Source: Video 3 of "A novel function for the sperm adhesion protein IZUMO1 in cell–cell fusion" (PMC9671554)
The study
The authors express gamete surface proteins in cultured mammalian cells that do not normally fuse, and use live imaging, content mixing and mutants to ask what these proteins can do. IZUMO1 is a mouse sperm membrane protein known to bind JUNO, its receptor on the egg.

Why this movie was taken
It is one of the live imaging experiments comparing candidate proteins. BHK (baby hamster kidney) cells were transfected with a mifepristone-inducible system for mouse IZUMO1 tagged with Venus at its C terminus. Green is IZUMO1-Venus, so it reports which cells make the protein and when; grey is bright field. Single panel, spinning disk confocal, 10x objective. Imaging began 3–4 h after mifepristone was added, one image every 6 min for 12 h; the printed clock (h:min) counts from the start of observation, 00:06 to 12:00. Scale bar 50 µm. Played at 7 frames/s.

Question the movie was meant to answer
How do cells expressing IZUMO1-Venus behave over 12 h, including towards neighbouring cells, and do any of them fuse or not?

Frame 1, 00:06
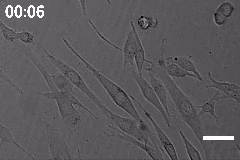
BHK cells are fibroblasts that spread, crawl and divide as single cells and do not normally merge, so any fusion here would have to come from the protein they are given. Mifepristone activates an engineered transcription factor that switches on the IZUMO1-Venus gene. The protein should then be made in the ER and carried to the plasma membrane, with Venus on its cytoplasmic tail. On sperm, IZUMO1 binds JUNO on the egg and so docks the two gametes. These cells were given no JUNO, so the experiment asks whether IZUMO1 alone can make touching membranes merge, which would bring two or more nuclei into one cytoplasm.

No cell shows detectable Venus yet, although the inducer has been present for 3–4 h. Transcription, translation, Venus maturation and build-up to a visible level probably account for the delay, and untransfected cells will stay dark. The culture looks healthy and sparse: most cells are stretched into spindles with long, thin processes, adhering and polarised. Where nuclei can be made out, as in the large central spindle, there appears to be one per cell. Several neighbours already touch or overlap along their sides and tips, giving the contacts fusion would need. A few compact, rounded cells are weakly attached, dividing or dying; one frame cannot tell which.

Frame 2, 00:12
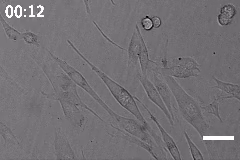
The BHK cells are still in the lag before visible IZUMO1: no cell has detectable Venus, so nothing that happens here can yet be credited to the protein. Six minutes is short for spread fibroblasts, and nearly all keep their shape and neighbours; the shared displacement and softer outlines come from a stage and focus shift, not migration or thinning.

The clearest real change is in the two small cells lying against each other above the flat, well-spread cell to the right of the central spindle. Their pointed tails have shortened and their far edge is now blunt and ruffled, probably actomyosin pulling in the tails while actin pushes out new lamellipodia. The border between them is harder to follow, but they already overlapped and focus has changed, so this is not evidence of fusion; ordinary crawling over one another explains it. Elsewhere, touching spindles keep separate outlines, and the rounded pairs remain rounded, without respreading.

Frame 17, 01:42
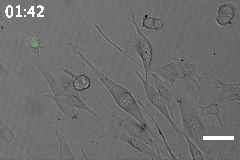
The first BHK cells now make visible IZUMO1, roughly 4–5.5 h after induction. Venus is first just above background in the small rounded cell at the upper left at about 01:00 and climbs steeply through 01:42. Its signal is stronger on one side, probably newly made protein in the ER and Golgi, although this resolution cannot separate those from the surface. The tether to its upper neighbour parts by about 01:00, just as Venus begins. That neighbour, now at the edge of the field, also gains faint Venus between about 01:00 and 01:42. Two tethered cells starting together are probably recent sisters carrying the same plasmid; the tether is gone and each brightens by itself, so this is no evidence of content sharing. Other neighbours stay dark.

A dark spindle cell to the lower right rounds up quickly, between 01:12 and 01:42, leaving one process behind. A notch in its edge at 01:42 makes mitosis likelier than detachment.

The two adjoining slender cells near the top now look like a single body. Without Venus or countable nuclei, overlap is a safer reading than fusion. The ruffling pair spreads broadly, while the rounded pairs still have not respread, making recent division less likely.

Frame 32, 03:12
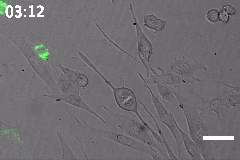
More BHK cells now make IZUMO1, at different times, probably because each received a different plasmid dose. The first producer brightens steadily, and its Venus gathers into patches around a darker centre, probably the nucleus ringed by loaded ER and Golgi. The second producer, its former tether partner at the upper left edge, is bright by 02:24. A flat, well-spread cell at the lower left shows faint Venus from about 02:24–02:36, so expression does not require rounding. The spread dark cell below the first producer extends up alongside or beneath it yet gains no Venus, so this apparent contact shows no fusion so far, although a membrane-anchored reporter would spread slowly.

Venus-negative cells keep cycling. The cell that had rounded is two cells by 01:48 and one of them soon respreads, confirming mitosis. The large spindle rounds up by 03:06–03:12 with a bar across its middle, probably a metaphase plate. One rounded cell at the upper right becomes two smaller bodies by 03:06, probably by division. The ruffling pair separates into two bodies, confirming that they had overlapped, not fused.

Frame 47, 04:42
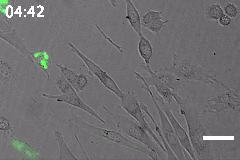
The BHK cells keep cycling and migrating while IZUMO1 builds up, and none visibly fuses. The large Venus-negative spindle confirms its metaphase: by 03:30 its chromosomes form two parallel sets with a furrow between them, by 03:42 it is two daughters, and by 04:42 both have respread end to end. This contact comes from division, not fusion.

The first producer grows brighter as its Venus gathers into fewer, larger clumps. These probably reflect protein accumulating in ER, Golgi or endolysosomes, perhaps from overexpression, so how much reaches the surface is unclear. The dark cell alongside it draws back toward the upper left until little more than its narrow end lies near the producer, and stays Venus-negative. It leaves as a separate cell, strengthening the case against fusion. The lower-left producer becomes elongated, with more diffuse Venus, and the rounded cell near it stays dark.

The apparently single body near the top resolves into two cells by 03:42 without rounding, supporting earlier overlap.

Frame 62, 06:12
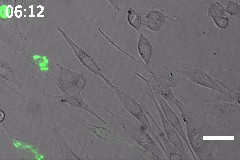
More BHK cells are switching on IZUMO1, and those already making it keep loading it into internal stores without merging with neighbours. The spindle cell at lower centre, with at most a trace of Venus at 04:42, slowly brightens along its outline and long tail by 06:12. This is probably its own late expression at a low dose, with protein in ER and perhaps the plasma membrane. Cells its tail overlaps stay dark, and no Venus-positive neighbour touches it as a source.

The lower-left producer's diffuse Venus condenses into a chain of bright clumps, clear by 05:30. Refocusing may contribute, but the first producer followed a similar course, so clumping probably accompanies accumulation. The first producer keeps its clumps and draws in its lower tail; the dark process beside it gains no Venus.

Near the top, two end-to-end dark cells part between 05:54 and 06:12 as the upper one shortens, perhaps entering mitosis. The ruffling pair's borders blur again, but both cells lack Venus and earlier separated after overlapping.

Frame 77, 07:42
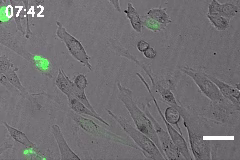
The BHK cells keep switching on IZUMO1 without merging, while Venus-negative neighbours go on dividing. A late producer appears by about 06:30 in the ruffled, rounded body near the top and brightens through 07:42. Its Venus forms a complete oval around a dark nucleus on one side, while the other side stays dark, so the body is two adjoining cells of which only one expresses.

The lower of the two parted cells rounds fully by 06:42 and splits by 06:54, so it, too, was entering mitosis. The upper one shows a plate at 06:24 and is two-lobed by 06:30, fitting division. A dark cell at the left edge rounds, divides and respreads within about an hour, and another rounds among the lower spindles by 07:42.

The large spindle's daughters, end to end since their division at 03:30, stretch their contact thin and pull apart by 07:12, leaving a clear gap. Both show a first trace of Venus around 07:36–07:42, stronger in the lower one, as expected if sisters inherited the same plasmid. In the first producer, the clumps merge into a denser mass, probably continued accumulation. Beside the lower-left producer, the formerly rounded cell spreads into apparent contact yet stays dark: no visible sharing so far.

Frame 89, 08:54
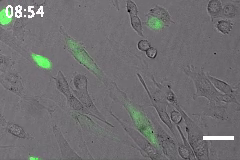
The two BHK daughters of the large spindle both switch on IZUMO1 and reach back toward each other. They are the isolated spindle right of the first producer and the broad spindle at lower centre. Through-focus images at 07:48 show one nucleus in each and no link across the gap, so neither can be receiving Venus from the other. Both brighten almost in step from the traces seen at 07:42, probably because they inherited the same plasmid. Their Venus is diffuse around a dark nucleus, as expected early on, probably in ER spread through a flat cell. Their facing tips extend from about 08:36; a barely detectable strand spans the gap at 08:48–08:54, putting IZUMO1 on both touching membranes. The strand is far dimmer than either body, so it could be an adhering process or a newly opened connection. The dark spindle between the lower daughter and the faint producer stays dark.

The first producer's clumps fill in to one compact, tapered mass, though saturation may hide internal structure. The dark cells near its lower process gain no Venus. Beside the lower-left producer, the dark neighbour shortens and separates, still dark, weakening any case for sharing.

Among the lower spindles, the rounded cell divides by 07:48, and another rounds and divides by 08:12.

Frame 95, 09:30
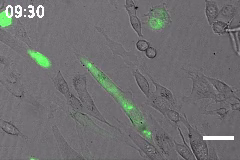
The two IZUMO1-making sister cells now very probably fuse, more than five hours after dividing and about two after fully separating. The faint strand between their tips strengthens at every frame from 09:00, then widens until one tapered spindle remains by 09:30, with no visible border. A broadening neck is what an expanding fusion pore would produce. Two dark ovals in the Venus, probably one nucleus from each cell, move from about 110 µm apart at 09:12 to about 70 µm at 09:30 inside the joined outline. The upper cell's rear draws in as the joined body shortens, probably by actomyosin contraction. Sliding overlap remains possible, because both cells already carried Venus, so its spread cannot prove content mixing. Bright Venus clumps form along the body, probably in internal membranes.

Dark neighbours beside it stay dark. That does not show IZUMO1 is needed on both membranes: the group that studies these cells reports that it acts from one side only (PMC10883674), and contacts here are few.

In the ruffled body near the top, the second cell gains Venus around its own dark nucleus, with a dim line between the two. Its own late expression explains this better than fusion or transfer.

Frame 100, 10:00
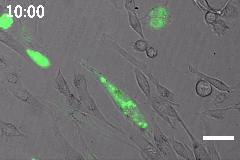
The joined IZUMO1 producers behave like one young syncytium. Two dark nuclei draw together inside one outline, from about 70 µm apart at 09:30 to roughly 25–30 µm by 10:00. The body keeps shortening and thickening while its upper end thins to a trailing tail, suggesting actomyosin is pulling one shared mass together. Nuclei gather in the same way when BHK cells carrying the worm fusogen EFF-1 fuse. A bright Venus band now lies between the nuclei, with more diffuse signal above than below. It capped the lower nucleus before the nuclei met, so it is probably that cell's Golgi and ER and not a remaining contact. New bright clumps appear below it by 09:54–10:00, fitting either organelle mixing or local accumulation.

In the ruffled body, Venus nearly evens out between two rounded lobes, but each keeps its own dark nucleus and a dim line separates them, so two adjoining producers remain the simplest reading.

A dark cell between the two brightest producers gains faint Venus from about 09:42. Neither producer visibly dims or merges with it, so late expression is likelier than transfer. Near the right edge, a spread dark cell rounds by 09:54, probably entering mitosis.

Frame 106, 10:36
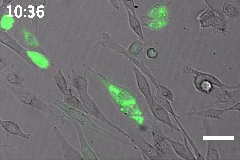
The joined IZUMO1 producers keep consolidating, which further favours fusion. Their body shortens and broadens, and the upper clumps move inward and coalesce by 10:36, probably as actomyosin contraction gathers internal membranes. The Venus band persists between two dimmer, rounded areas, most likely the two nuclei, which now lie close together with Golgi and ER packed between them, as in a young syncytium.

The ruffled body argues against fusion there: a cleft sharpens between its lobes, deepest at about 10:24, and the lower one flattens. Each lobe keeps its own nucleus, so these are two adjoining cells.

More cells switch on late. The cell between the two brightest producers brightens around a dark centre, keeping its own outline. Both members of the rounded pair below the top spindle gain faint Venus as one spreads; they are the sisters born at 06:54, so they probably share inherited plasmid. A slender cell at the bottom edge also brightens, its tip pointing at the faint lower-centre producer.

The rounded cell near the right edge divides: two bright bars, probably separated chromosome sets, appear at 10:18, and it is two-lobed at 10:24. One daughter then rides as a refractile sphere above the other.

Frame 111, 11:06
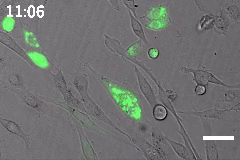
The joined IZUMO1 producers now look still more like one cell. The bright Venus band between the nuclei breaks up between 10:36 and 10:48, and by 11:06 similar clumps fill the whole body around small dark gaps, with the earlier upper-lower difference largely gone. A stable contact should have persisted as a line, so the band was more likely ER, Golgi or endosomes, now being dispersed and mixed in a shared cytoplasm. The accumulating, partly saturated Venus now hides the two nuclei seen earlier. Fusion remains very probable; direct content mixing was not tested.

Beside it, the lower of two end-to-end dark spindles rounds within about 6 min by 10:48 and stays round, probably entering mitosis. It was therefore a separate cell, and it gains no Venus.

Recent producers keep accumulating IZUMO1: the small rounded cell brightens faster than its sister, and the cell between the two brightest producers forms clumps, as earlier producers did, without merging. In the ruffled body, the cleft between the two nuclei becomes shallower.

Near the right edge, the refractile daughter shifts off its spread partner; both look healthy.

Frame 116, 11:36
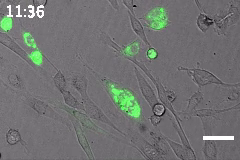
A second pair of IZUMO1 producers comes into contact, as a fusion candidate requires. The first producer shortens and rounds up toward the newer producer above it, probably by actomyosin contraction, and by 11:24–11:36 a narrow Venus-positive neck closes the gap. Both sides keep their own patterns, a dense mass below and clumps around a dark centre above, so this is adhesion or very early fusion; glare from the bright cell could also fill a narrow gap. At the bottom, the slender late producer slides its tip against the faint lower-centre producer; both outlines stay distinct, so two producers can touch without merging at once.

The earlier joined body stays single, with its clumps packing more densely. In the ruffled body the cleft fades and Venus becomes continuous between its two nuclei by about 11:24–11:36, so these two producers may be fusing, although tighter overlap or saturating signal could look the same.

Venus-negative cells keep dividing. The round cell beside the joined body becomes two unequal-looking bodies by 11:12, supporting mitosis. The spherical daughter near the right edge flattens and respreads by 11:36. At lower left, a dark spindle rounds within 6 min, probably entering mitosis.

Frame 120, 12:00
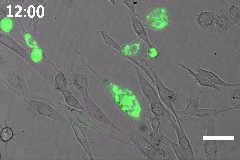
The second pair of IZUMO1 producers tightens its contact, but fusion is not shown. Between 11:36 and 11:48 the neck thickens as the lower cell draws up against the upper one, and by 12:00 the two abut. The lower stays a dense, rounded Venus mass and the upper keeps its ring around a dark centre, without the blending seen in the first joined body. Adhesion, overlap or very early fusion all fit. The two faint producers at the bottom also overlap, each with its own outline and nucleus. The ruffled body keeps continuous Venus around two nuclei, so whether its cells fused stays open.

The first joined body remains single with intermixed clumps. After nearly three hours, it is the one strong case for fusion, with two nuclei seen earlier in one outline. Dark neighbours gain no visible Venus, but contacts are few and a membrane reporter moves slowly, so this says little about whether IZUMO1 on one side could suffice.

Venus-negative cells complete ordinary division: the round cell beside the joined body flattens between 11:54 and 12:00 as its partner elongates. Near the right edge one daughter lies along an older neighbouring spindle while its sister has respread apart from it. The lower-left cell rounds further, fitting mitotic entry.

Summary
Mifepristone switches on IZUMO1-Venus in BHK cells, which normally stay single. The protein should pass through ER and Golgi to the plasma membrane, where it could act on a touching cell. No Venus is detectable at first; one cell shows it faintly from about 01:00, three clearly by 03:12, and others start throughout the movie, probably because plasmid dose varies. Venus usually begins diffuse or around a dark nucleus and later gathers into bright clumps, probably in internal membranes.

The large central spindle divides at 03:12–03:42 while still dark. Its daughters stay end to end, separate by 07:12, and both start making Venus at about 07:36–07:42. They extend back toward each other: a faint strand joins their tips by 08:54, thickens from 09:00, and one tapered body remains by 09:30. Two nuclei come from about 110 µm to 25–30 µm apart by 10:00, the Venus between them disperses by 10:48, and the body stays single to 12:00. A second pair of producers touches by 11:24–11:36 and abuts at the end without blending. Venus-negative cells crawl, overlap, separate and divide throughout.

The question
Largely. Producers accumulate IZUMO1, several become compact, and one pair of sister cells very probably fuses: separate and mononucleate at 07:48, bridged by 08:54, one body by 09:30 with two nuclei drawing together. Because they are sisters, incomplete division must be considered, but the gap from 07:12 to 08:42, with no link in through-focus images at 07:48, makes it unlikely. Content mixing is not proven, because both already carried Venus. The second pair (11:24–12:00) shows contact only, two faint producers overlap at the bottom without merging, and two adjoining producers in the ruffled body near the top lose their visible cleft by 11:24–11:36, which is unresolved. Dark neighbours gained no visible Venus that required fusion. No JUNO was supplied, so this fusion would not need it, in line with reports that IZUMO1 can fuse cells independently of JUNO (PMC10883674). One event, without a control in this movie, cannot by itself show that IZUMO1 caused it or how often it happens.

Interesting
1. Both partners in the probable fusion expressed IZUMO1, while dark cells touching producers stayed separate. This does not establish a need for IZUMO1 on both membranes: later work describes its action as unilateral (PMC10883674). Sisters that inherit the same plasmid and lie close together may simply be the likeliest pair to meet. Low confidence, as contacts were few. Test: mix IZUMO1 cells carrying one cytosolic dye with IZUMO1 or control cells carrying another, label nuclei, and count content mixing per contact.

2. Venus shifts from diffuse to clumped in several producers. IZUMO1 may be stalling in the secretory pathway or being endocytosed, so total Venus may misreport surface protein. The pattern is fairly sure, the compartment unknown. Test: surface-stain unpermeabilised cells for IZUMO1, and image with ER, Golgi and lysosome markers.

3. Bright producers often become compact, and I saw none clearly divide once Venus was visible, while dark cells divided repeatedly; some producers, including the fusing sisters, were born from divisions earlier in the movie. High expression may cause ER stress, weaken adhesion or slow the cell cycle, or these cells may simply not have been due to divide again. Low to moderate confidence: producers are few, and some were round before expressing. Test: track divisions against Venus level, with an unrelated Venus-tagged membrane protein as control and a stress reporter.

